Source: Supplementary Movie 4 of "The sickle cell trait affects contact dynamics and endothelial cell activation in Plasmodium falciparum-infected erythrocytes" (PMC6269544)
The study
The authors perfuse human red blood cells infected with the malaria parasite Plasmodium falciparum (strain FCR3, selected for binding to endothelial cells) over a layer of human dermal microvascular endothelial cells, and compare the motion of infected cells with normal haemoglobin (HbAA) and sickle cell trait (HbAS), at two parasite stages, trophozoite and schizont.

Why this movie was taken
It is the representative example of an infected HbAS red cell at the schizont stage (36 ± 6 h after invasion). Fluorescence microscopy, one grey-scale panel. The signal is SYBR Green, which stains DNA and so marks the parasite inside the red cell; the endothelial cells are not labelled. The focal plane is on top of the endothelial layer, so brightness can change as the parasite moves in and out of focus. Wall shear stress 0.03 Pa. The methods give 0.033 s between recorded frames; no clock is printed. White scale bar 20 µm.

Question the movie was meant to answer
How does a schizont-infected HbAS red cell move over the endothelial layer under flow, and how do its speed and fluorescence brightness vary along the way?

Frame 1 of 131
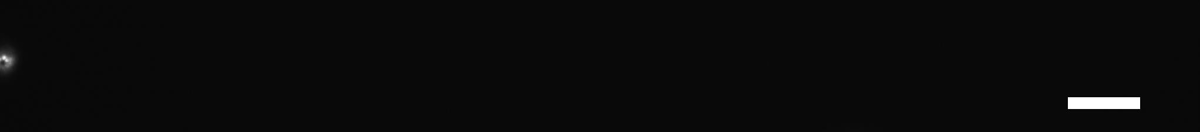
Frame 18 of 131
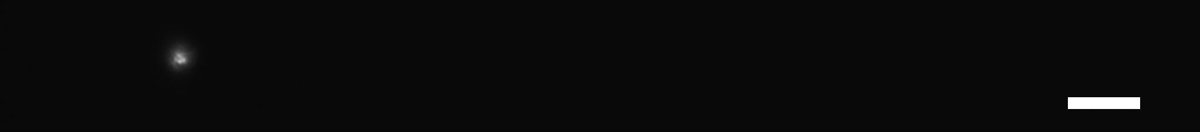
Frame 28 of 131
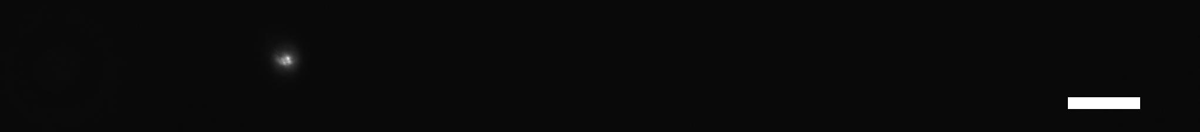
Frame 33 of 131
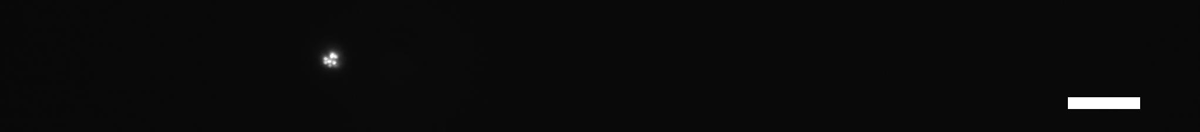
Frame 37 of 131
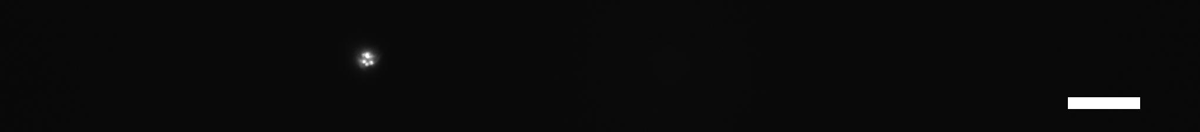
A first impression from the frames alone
A parasite sitting off-centre in a turning host could produce the once-per-turn speed and focus cycle without the host changing speed. In the frames the DNA is usually fast when blurred and slow when sharp, about once per full turn; in the earlier notes the speed swings roughly 10 µm/s either side of the mean. If the parasite is off-centre in a host rolling forward at one turn per 19-20 frames (about 10 rad/s), its DNA adds the rotation speed at the top of the orbit and subtracts it at the bottom. An offset of only about 1 µm gives a swing near 10 µm/s. The same orbit would move the DNA about 2 µm in height, so it would be low, in focus and slow, then high, blurred and fast, which is the observed pairing. This is simpler than the notes' preferred idea that the whole cell rises and sinks. It also explains one speed cycle per turn, whereas a symmetric flattened cell should give two. The speed of the DNA would then not be the instantaneous speed of the host, which matters for any adhesion reading. The offset is inferred, because the host outline is not labelled. Frames 64-71, where the cell slowed while still blurred, do not fit a fixed-axis version and would need wobble.

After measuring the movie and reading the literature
Off-centre malaria parasite may mimic host speed changes
In both filmed sickle-trait cells carrying late-stage parasites, the stained parasite DNA sped up and slowed down once per turn, as a parasite sitting about 1 µm off-centre would make it do, but whether the red cell itself also changed speed could be checked only in one different cell, using pigment and not DNA.

The decisive test cannot be run here: no movie shows parasite DNA and the red-cell outline together, and none shows an HbAS outline.

A parasite sitting off-centre in a rolling cell should run ahead of its host when it passes over the top and lag when it passes underneath. With the microscope focused on the wall, its DNA would look slow and sharp, then fast and blurred.

Movie 4 shows this. The DNA averages 83.5 µm/s with a 19.7-frame cycle of 8.7 µm/s that explains 68% of speed variance, equal to a 0.90 µm orbit. Speed follows blur (r = 0.79) except in frames 62-73, where the relation reverses. The nuclear pattern repeats at 20 frames and not at 10, so the cycle is one turn.

The cycle is clear in two of four fluorescence schizonts: both HbAS cells (8.5 and 9.8 µm/s), neither HbAA cell (about 3 and 1-1.5 µm/s), although all four repeat their pattern as they turn.

One HbAA schizont was filmed with its outline visible. Its pigment circles with 1.26 µm amplitude every 18.5 frames, giving 12.8 µm/s, while the outline has 3.2 µm/s, not distinguishable from noise (p = 0.14). A control shows that this is not blindness: an artificial host swing of 8.7 µm/s came back as 8.5. Pigment is sharpest when moving backward (r = -0.87 on clean background, -0.67 overall). So the proposed orbit is seen in one of one outlined schizonts, for pigment.

Against extending this to Movie 4: pigment is not DNA, and the HbAA DNA cycles are small, so pigment is probably more eccentric. That host still varies in speed, at another period. A flattened trophozoite host does change speed, with large bursts at two of four edge-on passages. The paper's simulated HbAS schizonts spike in whole-cell speed. A less spherical HbAS host would explain the two-against-two split equally well. One cycle per turn argues against a symmetric flat host, but not an egg-shaped one.

The source paper already states that the nucleus is off-centre and uses this to read brightness. Its velocity comes from TrackMate, compared with the simulated cell's centre of mass. In the passages read, and Figs 1-7 and Supplementary Figs 5-6, it does not say that the offset also enters velocity.

Verdict: oscillation confirmed; off-centre cause about 50% likely as the main source in Movie 4. It is a caution about within-turn speed; mean velocity averages out over turns.

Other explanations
1. The host itself rises, flips and really changes speed (the paper's reading; about 30% as main cause in Movie 4). For: simulated HbAS schizonts (reduced volume 0.75), tracked as whole cells, show speed spikes at amplitude dips (Fig. 5b); strong cycles appear in 2 of 2 HbAS and 0 of 2 HbAA fluorescence schizonts, as expected if HbAS cells are less spherical; the trophozoite host in Movie 5 jumps to about 65-70 µm/s at edge-on frames 8 and 51. Against: flat cells go edge-on twice per turn (Movie 5: frames 8, 27, 51, 78), while Movie 4 has one cycle per turn. This is weakened because only 2 of 4 edge-on passages gave a large burst, and a broad rise near frame 17 came face-on; an egg-shaped host could also give one cycle. 2. Mixture with wobble, neither dominant (about 17%): supported by frames 62-73 and the drifting face. 3. Tracking or focus artefact (about 3%): unchanged across thresholds and apertures. DNA tracking alone cannot separate 1 from the offset model, because both put speed in phase with height.

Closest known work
Nearest, opened: PMC6269544 (source). Same: off-centre nucleus, focus cycle, v-A anticorrelation. Differs: takes the fluorescent spot's speed as the cell's translational velocity. Left as new: the measured 1.3 µm pigment orbit against a host rim without significant turn-locked speed (1 cell), and the point that the same offset enters v. PMC7066226 (opened, keyword passages): rolling and flipping on CD36, velocity as distance over contact time; no parasite offset in those passages. PMC3665641 (opened, keyword search, no match). PMC8767062 and PMC6692299: title and abstract opening only (red-cell flip-flopping in shear; HbS/HbC infected-cell membrane mechanics). That an off-axis point on a rolling body speeds up and slows once per turn is established kinematics.

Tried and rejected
Feature drift relative to the DNA centroid as a depth measure: mostly backward at all phases and noisy in blur. Recovering the host axis in Movie 4: not identifiable from DNA alone (inference). Movie 10 tracking first locked onto a stuck cell; redone. Movie 10 raw spectra peaked near 8 frames, unrelated to its 25-frame turn. Darkest-pixel value as pigment height failed over varying background (r = 0.01); local sharpness worked. Pigment tracking in the flat trophozoite was unreliable, so only host speed is used there. Seven literature searches gave no closer paper.

